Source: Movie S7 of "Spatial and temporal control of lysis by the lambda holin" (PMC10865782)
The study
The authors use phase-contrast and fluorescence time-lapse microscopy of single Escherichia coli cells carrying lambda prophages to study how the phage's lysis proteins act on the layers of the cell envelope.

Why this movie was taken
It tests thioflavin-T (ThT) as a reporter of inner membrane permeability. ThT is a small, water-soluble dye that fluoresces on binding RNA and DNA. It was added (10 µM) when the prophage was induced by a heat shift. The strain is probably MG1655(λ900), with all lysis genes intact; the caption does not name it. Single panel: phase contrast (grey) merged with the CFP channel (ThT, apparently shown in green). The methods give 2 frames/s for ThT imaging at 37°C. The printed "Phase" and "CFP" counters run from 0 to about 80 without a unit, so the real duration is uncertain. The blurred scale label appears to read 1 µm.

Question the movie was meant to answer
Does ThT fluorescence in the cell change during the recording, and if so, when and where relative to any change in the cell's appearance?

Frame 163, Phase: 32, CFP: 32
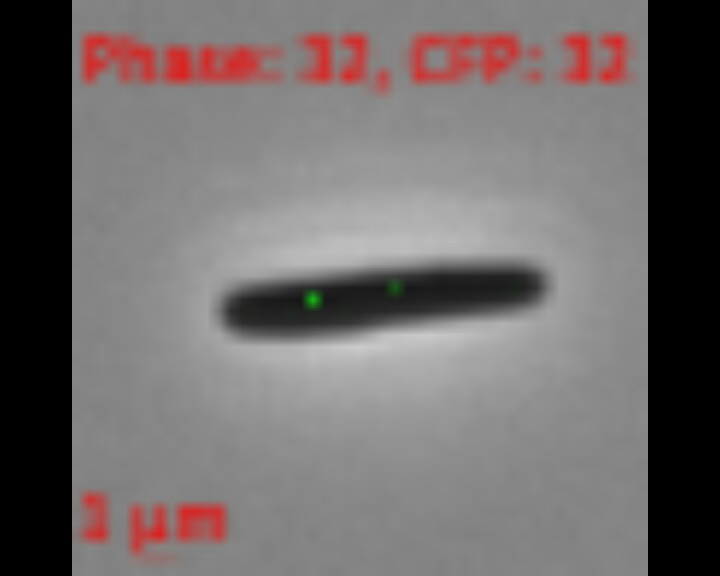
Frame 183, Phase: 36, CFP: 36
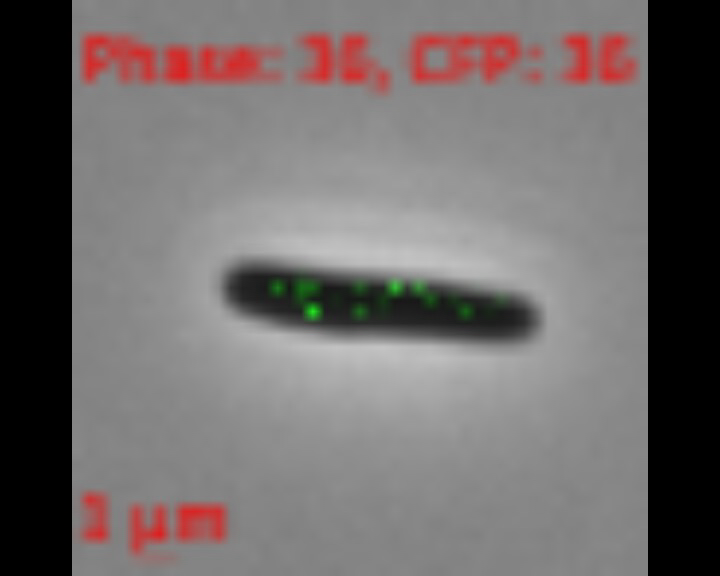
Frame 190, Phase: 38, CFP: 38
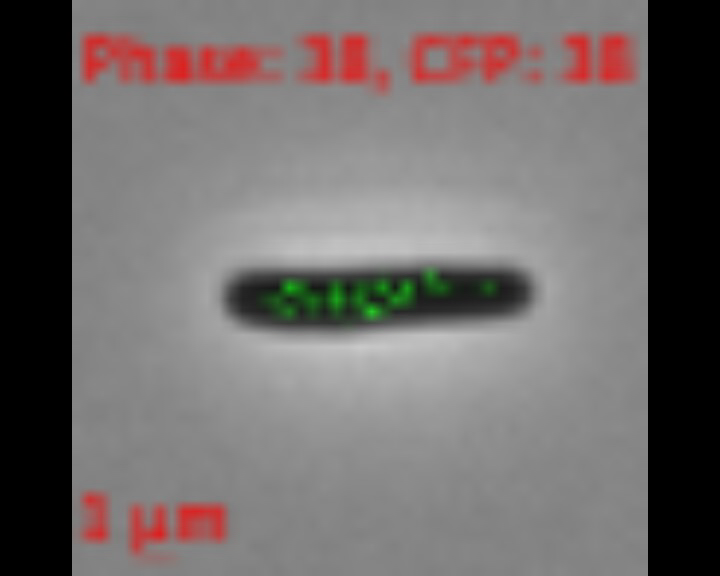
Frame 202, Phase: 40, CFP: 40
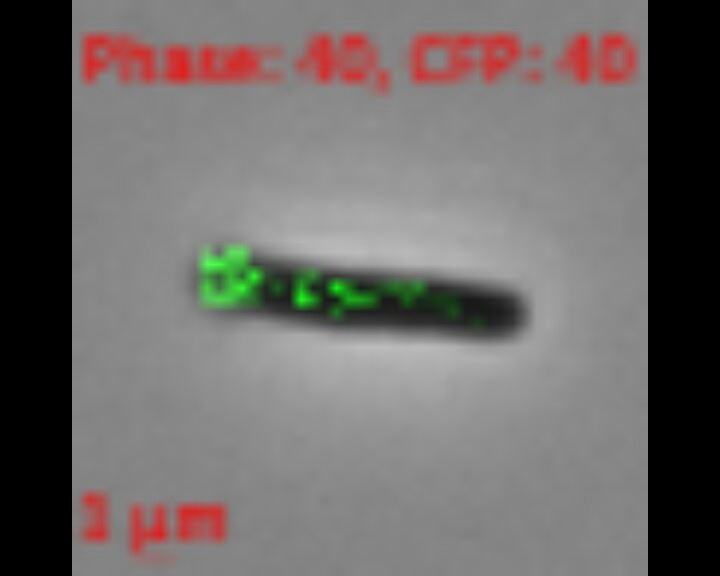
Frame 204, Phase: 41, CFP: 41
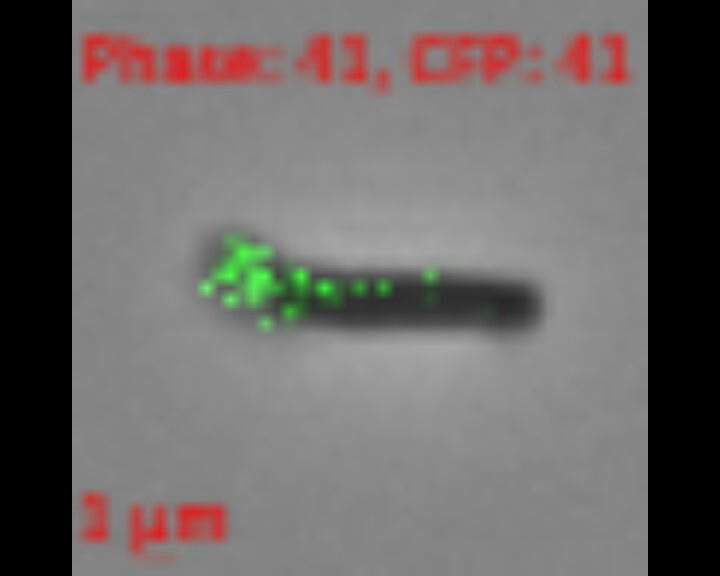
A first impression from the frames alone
The rod shortens and widens at an accelerating rate before it breaks, while staying dark. Seen: the notes measure about 12% shortening and 15% widening by 40, starting at about 32-34, with no local bulge and no loss of phase density. Inference: endolysin cuts the wall throughout the cell while the contents are still under pressure, so the rod creeps toward a rounder shape. A fall in turgor alone should narrow the cell. Lysis therefore appears to have a distributed softening stage before local failure, which argues against a purely local, blowout-type mechanism. It also raises the question of what carries the load meanwhile, possibly the outer membrane.

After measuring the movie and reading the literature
Infected cells shorten and fatten before bursting
In one cell filmed closely, the last seven or so seconds before phage lambda burst it made the rod about 12% shorter and 14% wider along its whole length before one end suddenly gave way; four of the five other movies checked show clear shortening with widening too, at different speeds.

The decisive control, a cell without endolysin, is not among the movies, and one of four cells with functional holin, endolysin and spanins barely shows the effect. Within those limits the observation is real.

In S7 the rod's length is stable to about 0.2% at baseline, then falls 12% by frame 201 while mid-body width rises 14%. The loss accelerates; an exponential fits better than a linear or quadratic fall. All five axial segments widen, no bulge is visible beforehand, and the cell stays dark. Tilt would not widen it, and the small focus drift earlier in the movie is far too small.

In this cell the projected envelope area changes by about 1%, while apparent volume rises 16%; a blur simulation puts the real gain near 10-14%, loosely bounded. Turgor loss alone would not do this. ThT enters at or slightly before the shape change and climbs with it.

Four of five other movies show clear shortening with widening. A spanin mutant starts the same way and continues to a sphere, so outer-membrane disruption is not required. A cell with secreted endolysin and no holin shortens slowly with no ThT entry until it breaks, so inner-membrane holes are not required. Two holin-GFP cells shorten 7-10% and widen 11-20%. A wild-type clip without dye, sampled every 2.5 s, changes under 1%, so effect size varies or imaging conditions matter. Constant area is not general: it rises about 10% in S5 and falls 8% in S9.

Endolysin is common to all, and distributed wall cutting is the best explanation, but it is inferred: neither wall integrity nor pressure was measured. The claim that this argues against blowout is not supported, since the left pole fails within one frame; general weakening and a local break are compatible. The outer membrane as load bearer is untested.

The paper describes uniform contraction and widening with secreted endolysin, and rounding in the S9 strain, but presents wild-type lysis as polar rupture of a rod, plots only fluorescence for this experiment, and draws an unchanged rod. Rounding before bursting is reported for phage N4, and spanin-defective lambda ends as spheres. What is left as new is the measured early rounding in three of four cells with functional lysis proteins: a new case of a known kind, needing many aligned cells with endolysin-null and no-dye controls.

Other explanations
(1) Osmotic swelling after holin permeabilization with an intact wall, ~0.1. For: ThT and volume rise together. Against: an intact wall should not let the rod shorten 12%; S9 shortens with no ThT. May contribute. (2) Turgor loss alone, ~0.03. Against: width and volume rise. It is not excluded in S9, where projected area falls. (3) Tilt, focus or threshold artefact, ~0.03. For: minor focus drift near frames 110-130. Against: four thresholds, width gain, repeats. (4) Dye, light or heating making the rounding larger, ~0.08. For: the unlabelled wild-type clip changes under 1%. Against: S5 and S6 have no ThT, but they are illuminated and carry a GFP fusion. Untested. (5) Weak or late spanin action exposing the rounding, ~0.06 as the reason it is visible in S7; the authors say this for the S9 strain. Untested. (6) Protoplast retraction from the poles: may add to length loss in S9 and S5/S6, where pole gaps or bays are visible; no gap seen in S7.

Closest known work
Nearest: PMC10865782 (opened), uniform contraction and widening by secreted lambda endolysin over ~400 s and rounding in the S9 strain. What is left as new: a measured early rounding in cells carrying functional holin, endolysin and spanins, before rupture (3 of 4 such cells). PMC12642591 (opened, selected passages): phage N4 infections show 'the characteristic rounding cell shape associated with SAR endolysin degradation of the cell wall prior to cell bursting'; same kind of event, different phage and endolysin type, no size traces in the passages read. PMC5295617 (opened, selected passages): spanin-defective lambda ends as spheres bounded by the intact outer membrane. PMC8372035 (opened, selected passages): beta-lactam lysis by local bulging with membrane area limiting expansion; local, not cell-wide. PMC10469335: abstract only in search, outer membrane as load-bearing. Berry 2012 was not opened (cited through PMC5295617).

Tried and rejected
Tilt, threshold choice and ThT overlay bleed were rejected as main causes in S7. Constant-volume rounding was simulated and gives only x1.04-1.06 apparent volume, not x1.16. General constant-area rounding was rejected: projected area changes by +10% in S5, +4% in S6, -8% in S9. A ~3% length and ~6% width drop as the holin raft appears in S5 (frames 85-105) was noticed but not claimed, as focus and GFP bleed are not excluded. Blue-channel repeats in S5/S6 were unstable, so their numbers rest on the red channel. The S1 spanin-mutant clip was not segmentable with my script. Movies S2-S4 were not opened because the limit of five was used. Literature search covered titles and abstracts only, so older lambda video papers may be missed.

